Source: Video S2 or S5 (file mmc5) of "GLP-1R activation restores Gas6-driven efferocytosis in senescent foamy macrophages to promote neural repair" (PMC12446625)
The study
The authors culture mouse bone marrow-derived macrophages, expose them to myelin debris with or without drugs, and test how the cells handle apoptotic neurons, alongside work in a mouse spinal cord contusion model.

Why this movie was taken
It is one of a set of live recordings comparing treatments. Macrophages were co-cultured with mouse cortical neurons made apoptotic with staurosporine. From the file order this is probably the group given myelin debris (1 mg/mL, 12 h) without a protective drug, but the treatment is not printed and an untreated or drug-treated group cannot be excluded. Imaging is label-free optical diffraction tomography: there is no dye, and grey levels reflect optical (refractive index) contrast. Single panel; the paper does not say which cell in view is which. The printed clock runs from 00:00:00 to 01:20:00 (80 min); about 21 distinct frames, so roughly 4 min apart. Scale bar 5 µm.

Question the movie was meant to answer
Do the macrophages take up apoptotic cells during the recording, and if so, when?

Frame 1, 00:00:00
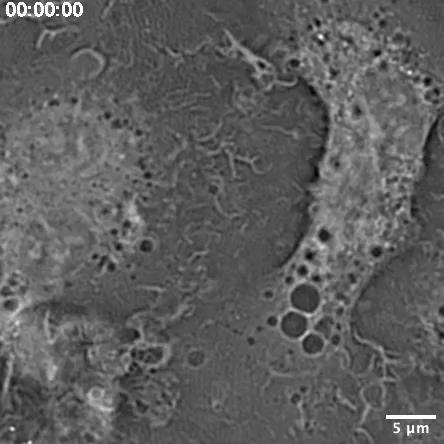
Macrophages in this co-culture have to find dying neurons, engulf them and digest them, a process called efferocytosis. From other work, receptors such as MerTK recognise phosphatidylserine exposed on the apoptotic cell, actin drives a cup around it, and the sealed phagosome then fuses with lysosomes. Myelin-laden macrophages lose much of this capacity for apoptotic cells [PMC4858887], which is what the experiment probes if this is the myelin-only group.

At time zero the probable macrophages are adherent and well spread. One has a thick, granular, elongated body, and another a broad granular centre grading into a very thin sheet. Curved, branched threads lie over the thin sheet; they are probably folds and ruffles of the surface membrane, although some could be mitochondria. The elongated cell holds a cluster of smooth vacuoles at one end, the largest about 3 µm across. Their contents have lower optical contrast than the surrounding cytoplasm, which suggests fluid, as in macropinosomes or swollen endolysosomes, rather than dense lipid or an intact corpse. In engulfing cancer cells, however, vacuoles left after digestion can look equally empty [PMC10669708].

The irregular, coarse material beside the broad cell could be an apoptotic neuron, debris or another macrophage. It lacks the compact, very dense look of the 4–6 µm corpse-like bodies seen in companion recordings, which makes a condensed corpse in this plane less likely. No phagocytic cup or enclosed corpse is clear, so this is the baseline against which any uptake must be judged.

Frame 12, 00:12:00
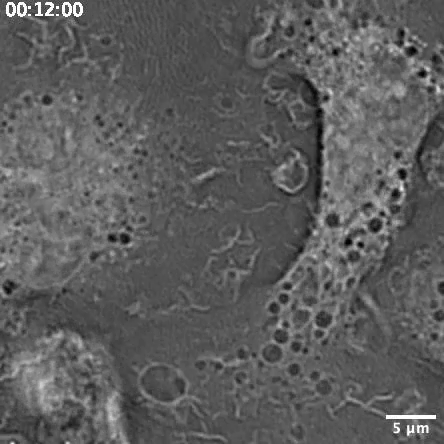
The macrophages are actively remodelling their membranes and vacuoles, but no corpse uptake is visible yet. In the elongated cell, the three large vacuoles lose their sharp outlines one after another: two stay sharp at 4 min and one at 8 min, each time with a fading ring where the neighbour had been. By 12 min many smaller ones occupy its tapering end. The lingering faint rings suggest that at least some vacuoles moved out of the optical plane; shrinkage and fission may account for the rest, as mouse bone marrow macrophages shrink macropinosomes by losing ions and water [PMC9630563].

Thin-walled rings have appeared by 12 min, one about 5 µm across beside the coarse body and a smaller, ruffled one near the elongated cell. Their interiors match the thin cytoplasm around them, so they are probably fluid-filled macropinosomes or closing ruffles, not phagosomes holding a dense neuron.

The threads over the thin sheet are almost wholly rearranged every 4 min and often curl into loops, as expected of surface ruffles.

The coarse body has become more compact and rounded, but could still be a dying neuron or a contracting macrophage; no cup surrounds it.

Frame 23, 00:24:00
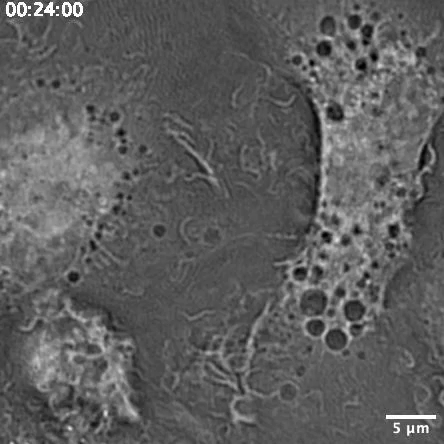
The elongated macrophage is rebuilding its large vacuoles, so fluid is cycling through its endosomes, but no corpse uptake is visible. A pale, thin-walled ring about 3.5 µm across lies at the very tip of its tapering end at 16 min, a vacuole of about 3 µm sits further in at 20 min, and a tight cluster fills the end by 24 min, while that end draws back and broadens. Vacuoles at its opposite end enlarge too. The 5 µm ring beside the coarse body is gone by 16 min. It may have shrunk and moved inward as the ring at the tip, which would be a macropinosome maturing, but at 4 min sampling it could equally have collapsed.

Since the large vacuoles return, their earlier loss was probably one phase of this turnover rather than lasting resolution. Their contents still have low contrast, which argues against dense neuronal cargo.

The broad macrophage shows a diffuse, dense patch about 4–5 µm wide at 16 and 20 min that is nearly gone by 24 min. Thickened cytoplasm passing through the optical plane is likely; a body above the cell cannot be excluded, but the patch has no sharp outline and no cup.

The coarse body loses its compact outline and shows folds that rearrange in every frame. This favours a living, ruffling macrophage over an inert corpse, though a blebbing dying cell remains possible. No cup surrounds it.

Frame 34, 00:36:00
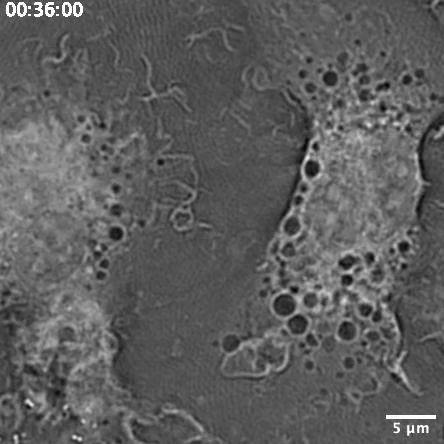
The elongated macrophage begins to shift its cell body toward the tapering end while it keeps drinking in fluid; uptake of a corpse is still not visible. The rear margin of its thick body draws in by about 5 µm between 24 and 36 min, leaving thin cytoplasm behind, as expected when a macrophage repolarises and pulls up its rear. Large vacuoles persist at the tapering end throughout, unlike their early loss. By 36 min others line its concave flank, squeezed between the plasma membrane and a mottled, vacuole-free central region that probably holds the nucleus. They may be travelling along this narrow corridor or swelling in place; 4 min sampling cannot tell.

Beside the tapering end, small branched ruffles at 32 min give way by 36 min to a scalloped loop nearly 7 µm wide. Its interior is only slightly denser than the surrounding thin cytoplasm, so it is probably a large macropinocytic ruffle, not a cup around a dense neuron.

The coarse body extends a ruffle at 28 min and draws it back by 32 min, and by 36 min its border with the broad macrophage is blurred. The ruffling strengthens the case for a living cell. The blurring could be overlap or contact, and without a cup it is not evidence of engulfment.

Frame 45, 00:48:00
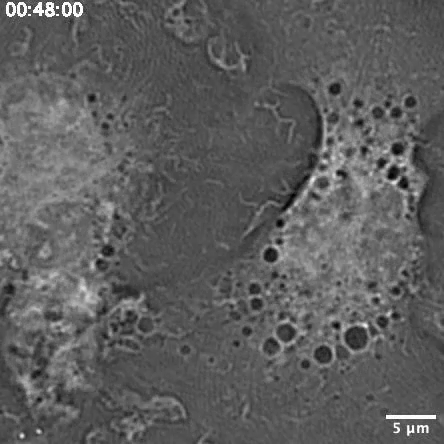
The elongated macrophage keeps shifting its cell body toward the formerly tapering end, while fluid uptake probably continues and no corpse uptake is visible. Its mottled central region, probably nuclear, moves roughly 4 µm that way, mostly after 40 min, and the rear margin follows by about 3 µm. The opposite end narrows to a neck and the concave flank is drawn into a smooth arc, probably because actomyosin tension pulls the membrane between adhesions. That flank loses most of its vacuoles by 44 min, so the line of them at 36 min was transient.

The scalloped loop is gone by 40 min, when small vacuoles crowd the tip of the cell ahead of several large ones already 2 µm or more across. The crowd thins at 44 min and is largely gone by 48 min, leaving the large vacuoles, up to about 2.5 µm, in an arc ahead of the nuclear region. Small macropinosomes may have fused with the large ones, but since those were there before the crowd thinned, shrinkage or movement out of the plane would look the same. No merger is resolved.

The coarse body puts out short spikes at 40 min and a ruffled, vesicle-filled protrusion by 48 min, further supporting a living cell. No dense cargo is enclosed.

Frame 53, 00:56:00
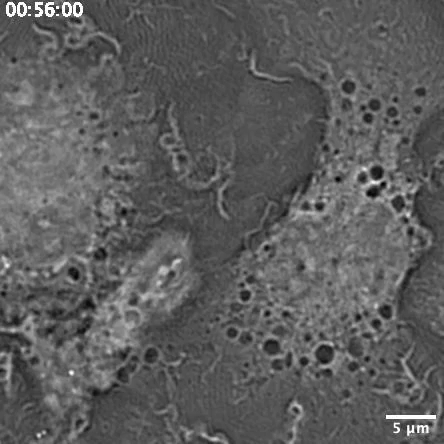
The coarse cell now reorganises most. Between 52 and 56 min it pushes a thick lobe, roughly 10 µm long, into the gap between the two macrophages. At about 2.5 µm/min or faster, this is plausible for actin-driven protrusion, and it further favours a living macrophage, although a body moving into focus or a large bleb of a dying cell remains possible. The lobe's soft outline suggests that it rises out of the optical plane, and its contrast stays well below that of the compact corpse-like bodies in companion recordings. A dark seam now separates much of this cell from the broad macrophage, so the blurred border at 36 min was probably overlap or contact rather than engulfment.

The elongated macrophage's nuclear region advances another 2–3 µm while its trailing part loses contrast, consistent with thinning. The contrast of its concave edge drops by about a third between 52 and 56 min, as that thinning would predict; nothing here reports tension directly. The arc of fluid vacuoles persists, and a looped ruffle over 10 µm long forms in the thin cytoplasm, so macropinocytosis probably continues. No cup encloses a corpse.

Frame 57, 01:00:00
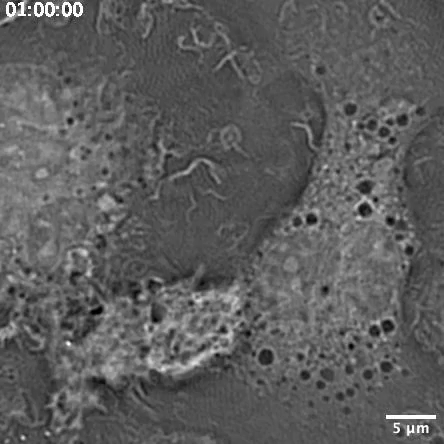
The coarse cell's lobe now swings toward the elongated macrophage and reaches its flank, so the two cells appear to touch, but neither is visibly engulfing the other. The leading edge advances roughly 5 µm in 4 min, and the soft lobe becomes a sharply resolved, folded mass with small dark pockets and a bright ridge along one margin. Probably it has come down into the optical plane and spread, with actin-driven ruffling at the ridge. Short spikes beside it could be filopodia or retraction fibres. This again favours a living macrophage, though label-free contrast cannot exclude a blebbing dying cell.

The elongated macrophage forms no cup around the lobe, and the border could be overlap rather than adhesion. Its nuclear region shifts about another 2 µm the same way. That region is some 14 µm wide and now looks like two ovals side by side, one with a rounded body that may be a nucleolus, so the cell is probably binucleate. The contrast of the concave edge stays low as the trailing part keeps thinning. The looped ruffle is gone, while fluid vacuoles persist; corpse uptake is still not visible.

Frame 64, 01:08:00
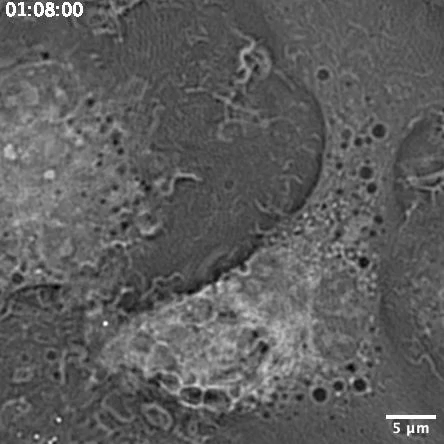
The coarse cell has pulled away from the broad macrophage's cell body and is merging its outline with the elongated one, making this the closest thing to an uptake candidate so far. By 64 min the border between them is lost, and one continuous edge runs along both. By 68 min the coarse cell's trailing end has drawn in by about 4 µm, leaving thin cytoplasm with ring-like ruffles behind it. Front advance with rear retraction fits actomyosin-driven migration over or under the neighbour. Engulfment or cell fusion could also erase the border, but neither an enclosing cup nor a sealed phagosome is visible, and the coarse mass never condenses into a compact, dense body.

Ruffles along the coarse cell's free margin at 64 min are followed by a row of bright-walled, low-contrast compartments, about 2.5 µm wide, at 68 min. These are probably forming macropinosomes, favouring a living macrophage, although blebs remain possible. The elongated cell's nuclear region becomes harder to see, probably through overlap or displacement, and fewer fluid vacuoles remain nearby; its former body has thinned almost to the level of the surrounding sheet.

The broad macrophage holds two compact, dense inclusions about 1 µm across. They could be endolysosomes, lipid or an ingested fragment; they are too small for a whole corpse, and no uptake event is seen for them.

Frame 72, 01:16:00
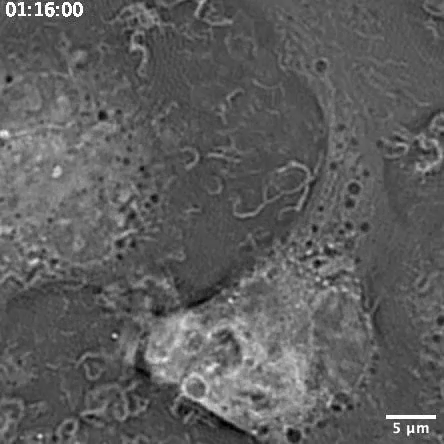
The coarse cell keeps hauling in its rear and compacting against the elongated macrophage, but the two now look side by side or overlapping rather than one inside the other. Its trailing tip withdraws about 5 µm over 8 min, leaving a blunt end beside a dark cleft, and its free margin is straight and sharp by 76 min, as expected if actomyosin tension pulls it taut. One of the elongated cell's presumed nuclei is clear at 72 min as a smooth oval beside the coarse mass, and a fainter, mottled oval near the concave flank may be the second. Their fading at 68 min was probably overlap or displacement. This weakens the uptake reading, though parts of the border stay unresolved.

Of the marginal compartments, one round, bright-walled example about 2.5 µm wide stands out at 76 min. Its contents are not dense, favouring a macropinosome or bleb. A mottled pocket about 4 µm across inside the coarse cell is ambiguous: it could be folds or a vacuole, and no cup was seen to precede it.

The elongated cell's neck shows lengthwise streaks and fewer large vacuoles by 76 min, consistent with stretching. Corpse uptake remains unproven.

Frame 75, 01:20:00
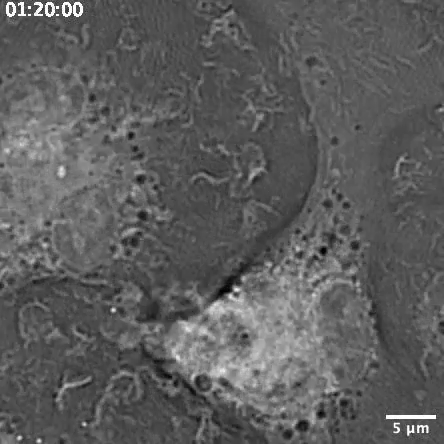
The coarse cell finishes drawing in its rear and packs closer against the elongated macrophage, still without a visible cup or phagosome. Its dense tip withdraws about 2.5 µm, leaving a faint, thin remnant behind, as in retraction of a migrating cell's rear. The mottled 4 µm pocket collapses to a dark spot about 1 µm wide, and the bright-walled compartment shrinks to about 2 µm and darkens inside. Both changes suit folds or fluid vacuoles better than dense neuronal cargo.

The elongated cell's clearer presumed nucleus remains a distinct oval beside the mass, but no border separates the cells and the mass shows no clear nucleus of its own, so overlap, fusion or one continuous cell all remain possible. Fluid vacuoles now crowd both ends of that oval. The broad macrophage shows two smooth ovals, probably nuclei of a binucleate cell or two overlapping cells.

Over 80 min, the movie shows vigorous ruffling, vacuole turnover and probably migration, but no demonstrable corpse uptake. Nor does any body as compact and dense as the corpse-like objects of companion recordings enter the plane, so the macrophages here may simply have met no target. Without labels or depth, hidden or earlier uptake cannot be excluded, nor can a myelin effect be inferred.

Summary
Macrophages clear dying cells by recognising phosphatidylserine, closing an actin cup around the corpse and digesting it in a phagosome; this is known from other work. Here the probable macrophages mainly ruffled, turned over fluid compartments and moved. The elongated cell's first large vacuoles were lost from view by 12 min and a cluster was back by 24 min, probably through macropinocytosis, fusion and movement through the optical plane. From 24 to 60 min the rear of its thick body drew in by about 11 µm, roughly 0.3 µm/min, and by 80 min its nuclear region, probably two nuclei, had shifted roughly 15 µm toward the formerly tapering end while its former body thinned. The coarse cell ruffled, then pushed out a thick lobe at 52–56 min and touched the elongated cell at 60 min. It lost a visible border with that cell by 64 min and retracted its rear through 80 min, as in actomyosin-driven migration. By then the coarse mass lay against a smooth oval, probably one of the neighbour's nuclei.

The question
I saw no demonstrable uptake of an apoptotic cell, so I cannot give an uptake time. No cup or sealed phagosome holding dense cargo is visible. In companion recordings, corpse-like bodies appear as compact, very dense objects 4–6 µm across, and in one a macrophage reaches such a body at about 28 min and ruffles around it. Nothing comparable is in the plane here, so the movie more likely shows macrophages without a visible target than macrophages refusing one. Hidden, earlier or faster uptake remains possible, and empty-looking vacuoles can also be left after digestion [PMC10669708]. The closest candidate is the coarse cell at 60–68 min, when its border with the elongated macrophage disappears. Its ruffling, its moderate contrast and its side-by-side position at 76–80 min favour a migrating macrophage. No object is identifiable as a neuron, so lack of uptake cannot be called failure or attributed to myelin.

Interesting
1. The coarse and elongated cells lose their border from 64 min and stay together to 80 min. This could mean overlap, tight adhesion or early fusion; the probable paired nuclei of the elongated and broad cells suggest that multinucleate cells occur here, but not how they formed. I am confident of the association, not of the mechanism. Two-colour membrane and cytosol labels with 3D imaging would show mixing or separation; an annexin V and neuronal label would test the corpse alternative.

2. Large vacuoles disappear from view and return within about 24 min. A 5 µm ring at 12 min, a 3.5 µm ring nearer the cell at 16 min and a 3 µm vacuole inside it at 20 min could be one macropinosome shrinking as it moves in, as bone marrow macrophages do from other work [PMC9630563], but the links between frames are unproven. Fluorescent dextran, LAMP1 imaging and the macropinocytosis inhibitor EIPA, at faster sampling and in 3D, would test it, and comparison with untreated cells would show any myelin effect.

3. The elongated cell's body and nuclear region move far as the cytoplasm behind them thins, suggesting repolarisation or migration by nuclear repositioning. The shift is fairly certain, but nuclear identity and driving force are not. A DNA dye with F-actin and microtubule reporters, plus myosin II or dynein inhibition, could separate the possible motors.

